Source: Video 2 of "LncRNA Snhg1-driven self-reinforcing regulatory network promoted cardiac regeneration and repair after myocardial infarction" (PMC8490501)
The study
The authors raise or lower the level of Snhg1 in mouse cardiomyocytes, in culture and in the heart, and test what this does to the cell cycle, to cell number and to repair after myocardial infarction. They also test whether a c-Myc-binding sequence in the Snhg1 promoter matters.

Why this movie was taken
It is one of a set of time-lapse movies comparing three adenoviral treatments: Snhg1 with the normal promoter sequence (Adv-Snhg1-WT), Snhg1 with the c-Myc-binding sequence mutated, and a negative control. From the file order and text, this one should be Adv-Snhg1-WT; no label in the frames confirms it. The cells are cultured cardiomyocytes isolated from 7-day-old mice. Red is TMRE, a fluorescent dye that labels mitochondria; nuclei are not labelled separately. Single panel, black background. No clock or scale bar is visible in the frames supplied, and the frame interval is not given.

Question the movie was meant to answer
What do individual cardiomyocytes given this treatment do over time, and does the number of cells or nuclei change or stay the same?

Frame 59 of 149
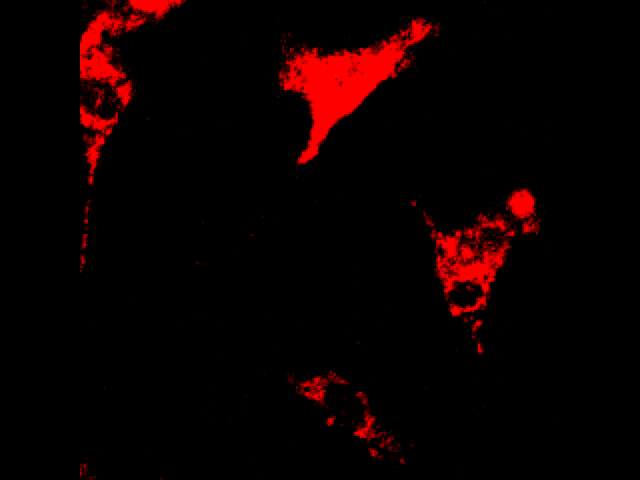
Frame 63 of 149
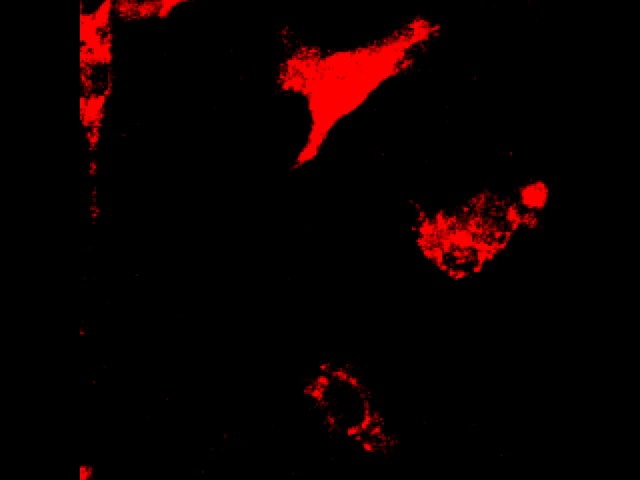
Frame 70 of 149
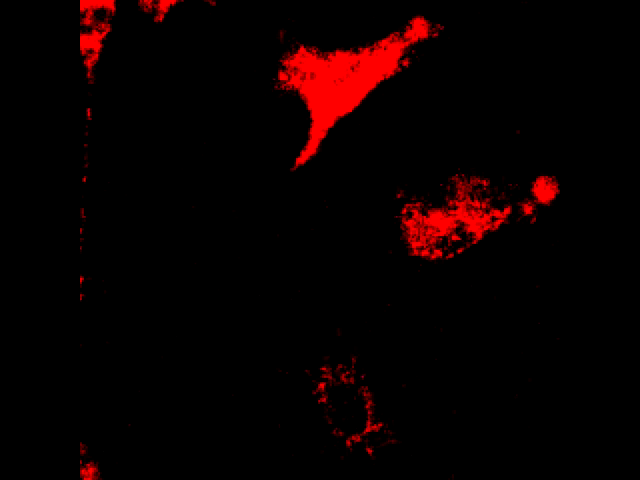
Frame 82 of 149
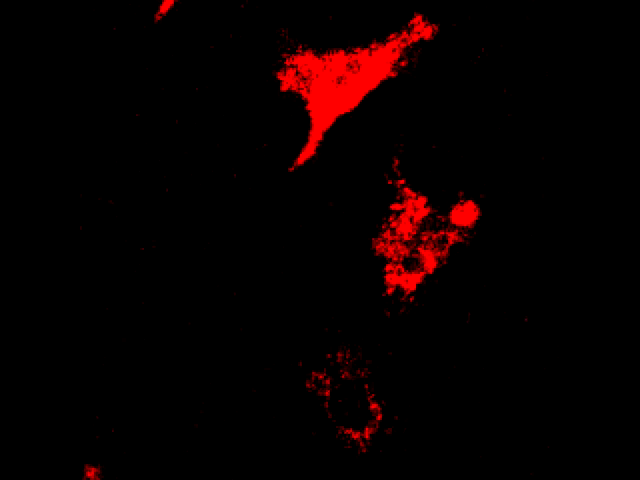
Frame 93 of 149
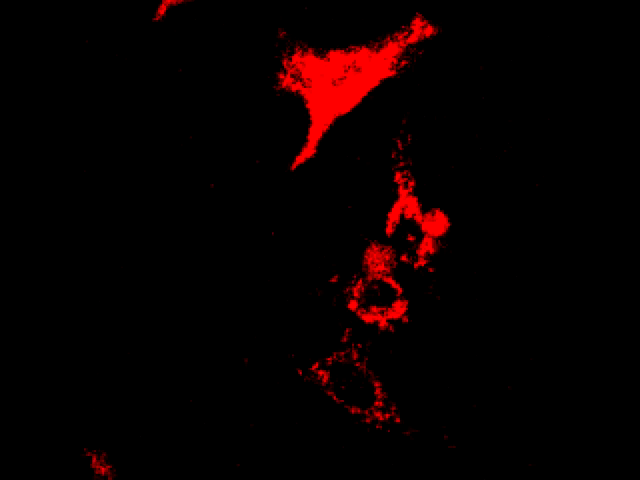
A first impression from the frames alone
One clear nuclear void is lost in a compacting cell, two voids then appear, and the body splits into two independently moving units. Seen: one sharp round void at 59. The rear snaps in, the void breaks up, and only small shifting gaps remain at 63-80. Two zones are visible from 85, two masses by 93, and independent movement by 97-103. Inference: losing a mitochondria-excluding void in a shortened cell, then gaining two, is the order expected if nuclear envelope breakdown and reassembly were hidden in a cell that stayed partly spread. The rear snap could then be incomplete mitotic rounding. Against this, no round stage, plate or furrow is seen, a small irregular gap persists around 70, and a dim second zone existed from about 49. A binucleate cell torn apart by opposing traction, or two overlapping cells separating, remains at least as likely. This is the only event in the movie that could add a cell by division.

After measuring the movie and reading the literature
Pictured heart-cell "division" is not settled
The one cell that the paper's figure presents as a dividing heart muscle cell does become two bodies, but a second, dimmer nucleus-like gap shows in the five images before the supposed division, so this movie cannot tell division from a two-nucleus cell, or two overlapping cells, pulling apart.

The deciding tests, a nuclear and a membrane label before the split, cannot be run on these files. What follows concerns one cell.

The separation is real and already published. Figure 8F arrows this cell as one body at 1, 12 and 18 h and two at 22 and 36 h, and the text calls it cytokinesis. The figure omits the stretch between 12 and 18 h, where the first reader's doubt lies.

In that stretch the sequence is less clean than 'one void lost, two gained'. In 5 of 5 distinct images at 53-59, a dimmer enclosed zone sits at the upper right, with the size and contrast of the two voids first accepted at 85. A smaller gap stays at the lower edge in 10 of 10 distinct images at 60-73. Against this, the second zone meets the same limits in 0 of 7 images at 43-52, the limits are also met by gaps in 4 of 15 void-poor images, and my second detector gives false positives stronger than the zone. Neither gap can be followed through 75-80. The zone is seen; that it is a nucleus is inference.

Could a nucleus be hidden? The saturated upper cell has two DAPI nuclei at 40 h, yet two spots are clear only from about 109-119, as saturation falls. That is one cell, stained only at the end. A control-movie cell that I first took as losing its void keeps a dark gap between two patches, so it does not support the point.

Video 1 is the only similar event found, in 1 of 3 other movies. It has 2 irregular images between one void and two, against 15 here. It also shows that a one-to-two-void sequence can occur in a spread cell, so absent rounding is weak evidence. Void areas do not discriminate: at 83 the products here are about half of the earlier void, as mitosis would predict, while at 86 they exceed the last clear void. Video 1 gives similarly mixed ratios.

Both products are cTnT-positive and mononucleate at 40 h. This argues against a non-muscle product and says nothing about how many nuclei were present before.

I put pre-existing duality at about 50% and true division at about 45%, which is not a decision. The nearest opened outside paper reports rounding in cardiomyocytes that complete cytokinesis and rare division of binucleate ones. What remains new is only a caution about one published example. It does not test the paper's counts of dividing cells. No time in hours should be read from 92 distinct images. Supplementary figure pages were not opened.

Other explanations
(1) True mitosis and cytokinesis in a partly spread cell, the authors' reading: about 45%. FOR: the order one sharp void, poor voids, two voids, two bodies; both products cTnT-positive with one DAPI nucleus each at 40 h, which is equally expected from a binucleate cell or two cells parting; Video 1 shows a similar sequence in a spread cell, so lack of rounding counts little against it (1 cell). Traced voids at 83 are 429 and 566 px2, about 0.45 and 0.59 of the earlier 955, which would fit halving. AGAINST: the second zone before the loss, the residual gap, the 15-image void-poor phase. 
Area test, both ways: here 641 and 833 at 86 against 536 at 59. In Video 1, 859 and 479 at 139 against 1,718-2,093 at 116-128 but only 978 at 132, with products of 861 and 866 at 148. The answer depends on which frames are chosen, so this test does not discriminate. 
(2) No real separation, display artefact only: under 5%; two bodies move apart. 
(3) A cell entering from outside the field: no source seen. The small bright round object from about 46 stays beside the upper body.

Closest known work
PMC8490501 (opened, source): same cell and split, reported as cytokinesis; nothing is left as new except a caution that the omitted frames do not exclude two nuclei or two cells beforehand. PMC4558647 (opened, eLife 2015), nearest outside paper: mouse cardiomyocytes completing cytokinesis rounded up, spread ones became binucleate, and rare binucleate cells re-entered the cycle, rounded and divided. Same: separation of cardiomyocytes, including binucleate ones. Differs: reporter cells, rounding seen. PMC12136222 (opened, preprint): adult human cardiomyocyte cytokinesis, live imaging then DAPI; different inducer. PMC6883062 (not opened, search entry only): beta-catenin and cytokinesis of multinucleated cardiomyocytes. The searches made returned no paper on mitosis-free splitting of binucleate cardiomyocytes; this is a limited search.

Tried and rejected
Nuclear area as evidence against division: rejected on review, because it depends on the frames chosen; the contour also leaked at 66, 69 and 80 and failed in Video 1 at 156 and 168. Control-movie cell as proof that a void can vanish without division: rejected on review. Its ring at 41 becomes two bright patches with a dark gap between them at 46-81 and is a ring again at 122-142, so the gap may never have gone. Ring and circle detectors as nucleus counters: rejected as decisive, false positives up to 0.73 and a miss at 43; on the upper cell most of the top peaks lay outside it, so its two spots rest mainly on the images. Total TMRE signal and real-time durations: rejected, saturation and repeated frames.

